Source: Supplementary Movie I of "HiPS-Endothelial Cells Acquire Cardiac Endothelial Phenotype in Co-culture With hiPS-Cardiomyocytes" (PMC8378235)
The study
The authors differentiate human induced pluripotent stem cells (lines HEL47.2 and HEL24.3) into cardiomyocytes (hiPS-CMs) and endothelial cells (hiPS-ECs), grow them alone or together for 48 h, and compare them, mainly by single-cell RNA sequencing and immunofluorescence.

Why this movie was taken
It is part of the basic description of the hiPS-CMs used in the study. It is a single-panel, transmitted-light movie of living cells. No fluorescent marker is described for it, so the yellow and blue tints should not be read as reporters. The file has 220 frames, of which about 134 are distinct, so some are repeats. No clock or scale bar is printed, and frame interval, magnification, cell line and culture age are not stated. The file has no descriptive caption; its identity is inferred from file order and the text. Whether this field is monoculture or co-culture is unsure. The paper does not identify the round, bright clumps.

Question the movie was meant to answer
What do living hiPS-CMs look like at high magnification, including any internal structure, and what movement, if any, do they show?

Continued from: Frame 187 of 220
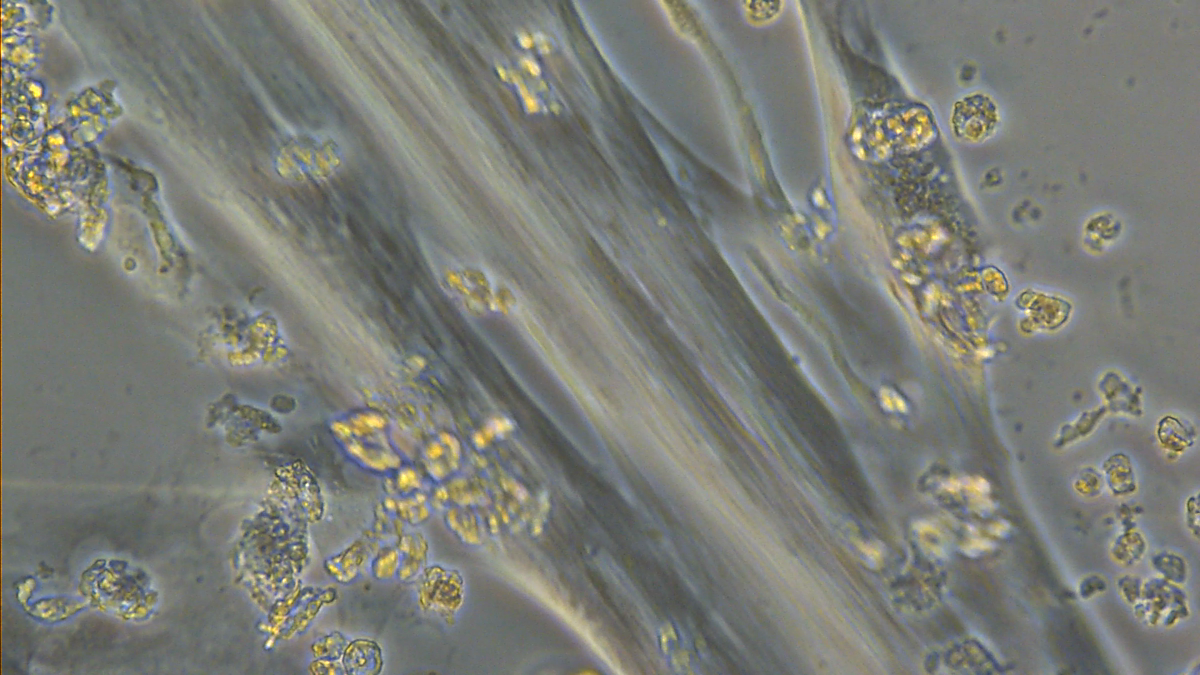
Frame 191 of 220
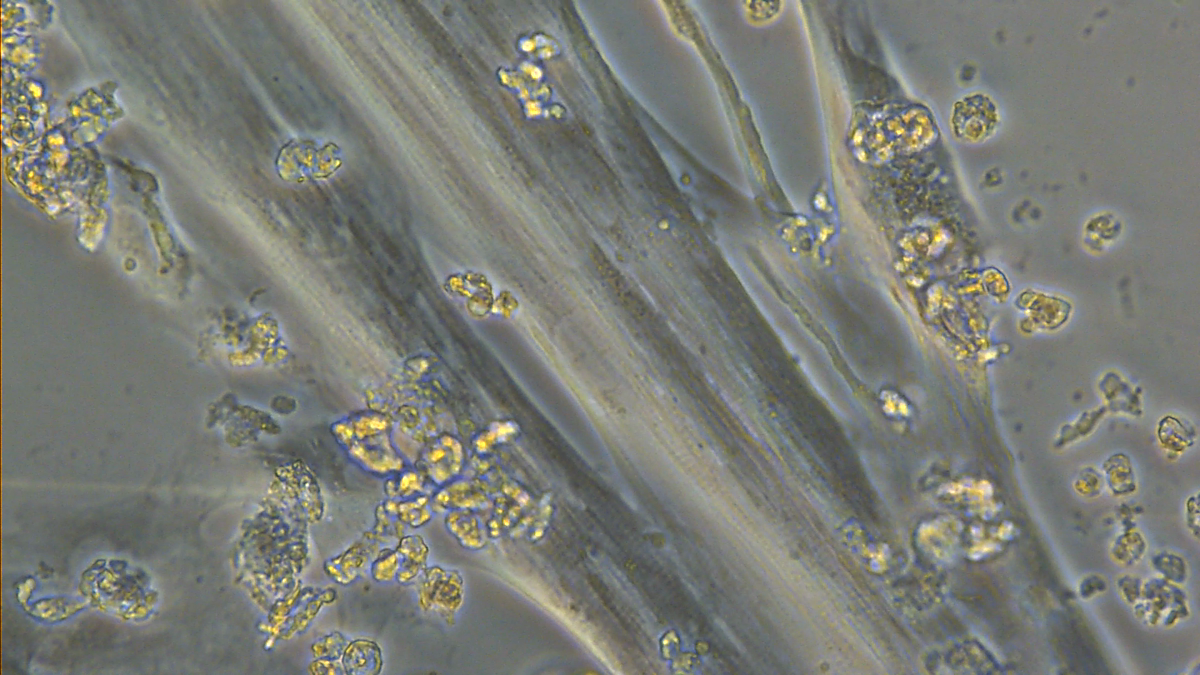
The cardiomyocytes have nearly finished re-lengthening and are settling into diastole after their third beat. Clumps that were streaked at frame 187, still up to about one cross-band spacing behind rest, are sharp by 191 (188-190 repeat 187), and nearly all lie within about half a spacing of it, with the thin process nearly straight. Faint cross-bands reappear in the central cells, still in register, so the sarcomere lattice has come through another cycle without visible disruption.

The bundle slows about 24-27 frames after onset in all three beats, despite varying beat intervals and repeated frames. In cardiac muscle generally, sarcomeres shortened below slack length are pushed back by titin and the cytoskeleton, while stretched neighbours and matrix can also pull. These forces fade as resting length approaches, so a heavily damped bundle should decelerate without bouncing, as happens here. Arrival at the earlier resting position also confirms that the backward stroke had carried the segment past it.

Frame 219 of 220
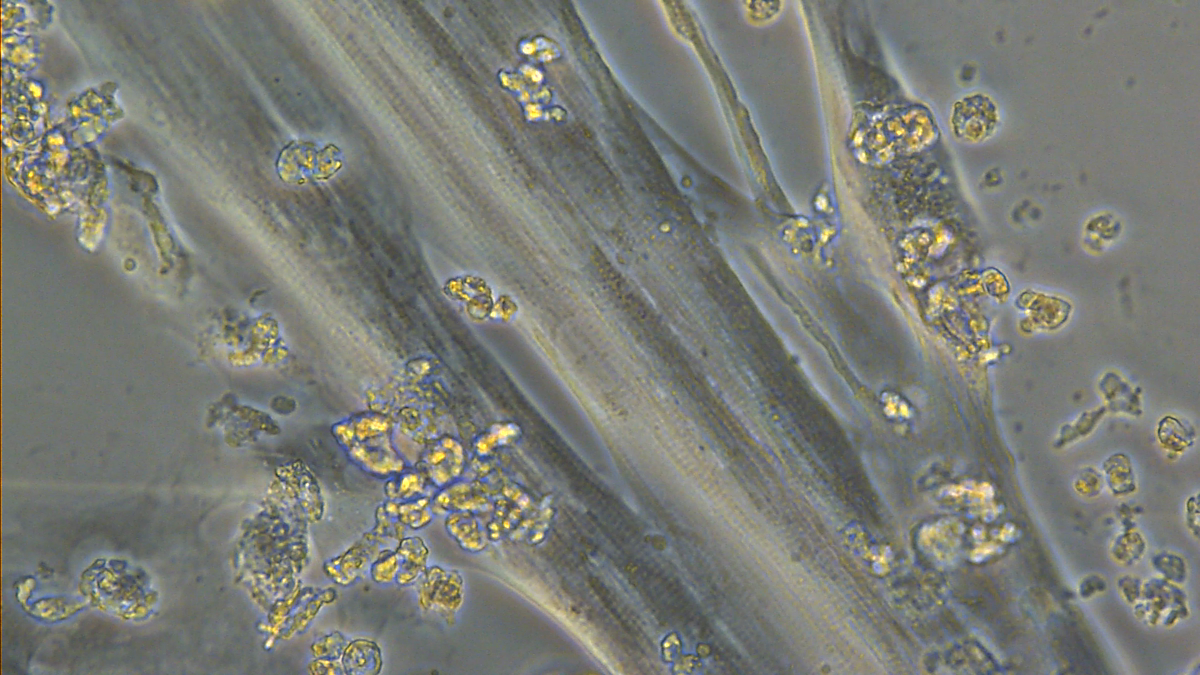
The cardiomyocytes rest through this interval, so the last outward movement was the end of the third beat and not another turning point. Attached clumps make a final creep of a fraction of a cross-band spacing, fading by about frame 210, and the thin process keeps its shape. Nearly all clumps end where they lay before the beat. All three beats thus ended with a slow return to the same resting position from behind it, so the overshoot of the backward stroke is a regular part of the beat, probably with active shortening by this segment's own sarcomeres.

Fine cross-bands stand out in register across several neighbouring cells, with the same spacing as at the start, partly because compression blur has eased. The sarcomere lattice has therefore survived three beats, as expected if filaments slide without disassembling.

Earlier onsets, roughly 60-70 frames apart, would place a fourth just beyond the movie's end, so this quiet fits ordinary diastole. The movie shows rhythmic, mechanically coupled beating of striated cells; what paces them, and each segment's share of force, remain unresolved.

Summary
These hiPSC-derived cardiomyocytes form a mechanically linked bundle of co-aligned, cross-banded myofibrils. The bands are probably sarcomeres in register, and the repeated beats are presumably powered by calcium-triggered cross-bridge cycling, though neither calcium nor voltage was recorded. The movie opens on what is probably the fading tail of an unseen beat. The cells then rest until frame 33 and beat three times, with onsets near frames 35, 103 and 164. Between beats they rest at about 64-101, 130-163 and 191-219, each rest beginning with a small, decaying creep. No frame interval is known, and a fresh picture comes only about every three frames, so timing is approximate and short holds cannot be judged.

Each beat first carries the segment outward and stretches it by roughly 5%, as if cells beyond the field shorten more strongly. The segment then shortens, passes its resting position by two to four cross-band spacings, and re-lengthens to rest. Attached clumps lie on opposite sides of rest at frames 39 and 52, 106 and 120, and 167 and 184. By frame 219 nearly all are back where they began. One clump shifted a little with every beat, so it was probably loosely attached.

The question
The movie answers this clearly for appearance and motion, and partly for internal structure. The hiPS-CMs are long, broad, closely aligned cells with fine cross-bands in register across neighbours, best seen at rest (frames 1, 158 and 219). They beat repeatedly without described pacing, sliding along the fibre axis outward (35-39, 103-106, 164-167), backward past rest (42-52, 110-120, 171-184) and out to rest, while loose debris stays put. The bands reappear after every beat with the same spacing. Sarcomere identity rests on pattern alone. The stretch and shortening of the segment can be estimated from attached clumps and cell texture, but individual sarcomeres cannot be followed through a beat, and absolute beating rate and calcium cannot be measured. Whether the cells are in monoculture or co-culture remains unknown.

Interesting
First, the segment passes its resting position on each return and ends slightly shorter than at rest, by roughly 1-4%. Weaker sarcomeres may be stretched first, then shorten as stronger segments relax; staggered activation or a second activation is possible. Sarcomeres of hiPS-CMs compete in such a tug-of-war, but largely at random (PMC13574337); here whole segments repeat the same sequence, which suggests a fixed difference along the bundle. I am confident of the overshoot, less of its cause. Voltage and calcium imaging with fluorescent Z-disc tracking over a wider field would test it.

Second, a thin, unstriated process straightens on outward strokes and kinks on backward ones. It probably acts as a passive tether, perhaps a non-myocyte or cardiomyocyte extension (moderately sure). Troponin, vimentin and CD31 staining would identify it, and laser cutting would test whether it carries tension.

Third, the large cluster along one edge trails the other clumps in all three beats: it is still streaked at frames 52 and 120 when others are sharp, and still edging outward at 171 when they already return. Neighbouring cells may differ in load, attachment or calcium removal, but the cluster could also lag on a loose attachment. I am confident that the lag repeats, less of its cause. High-speed tracking of intracellular structures with calcium imaging would separate these.

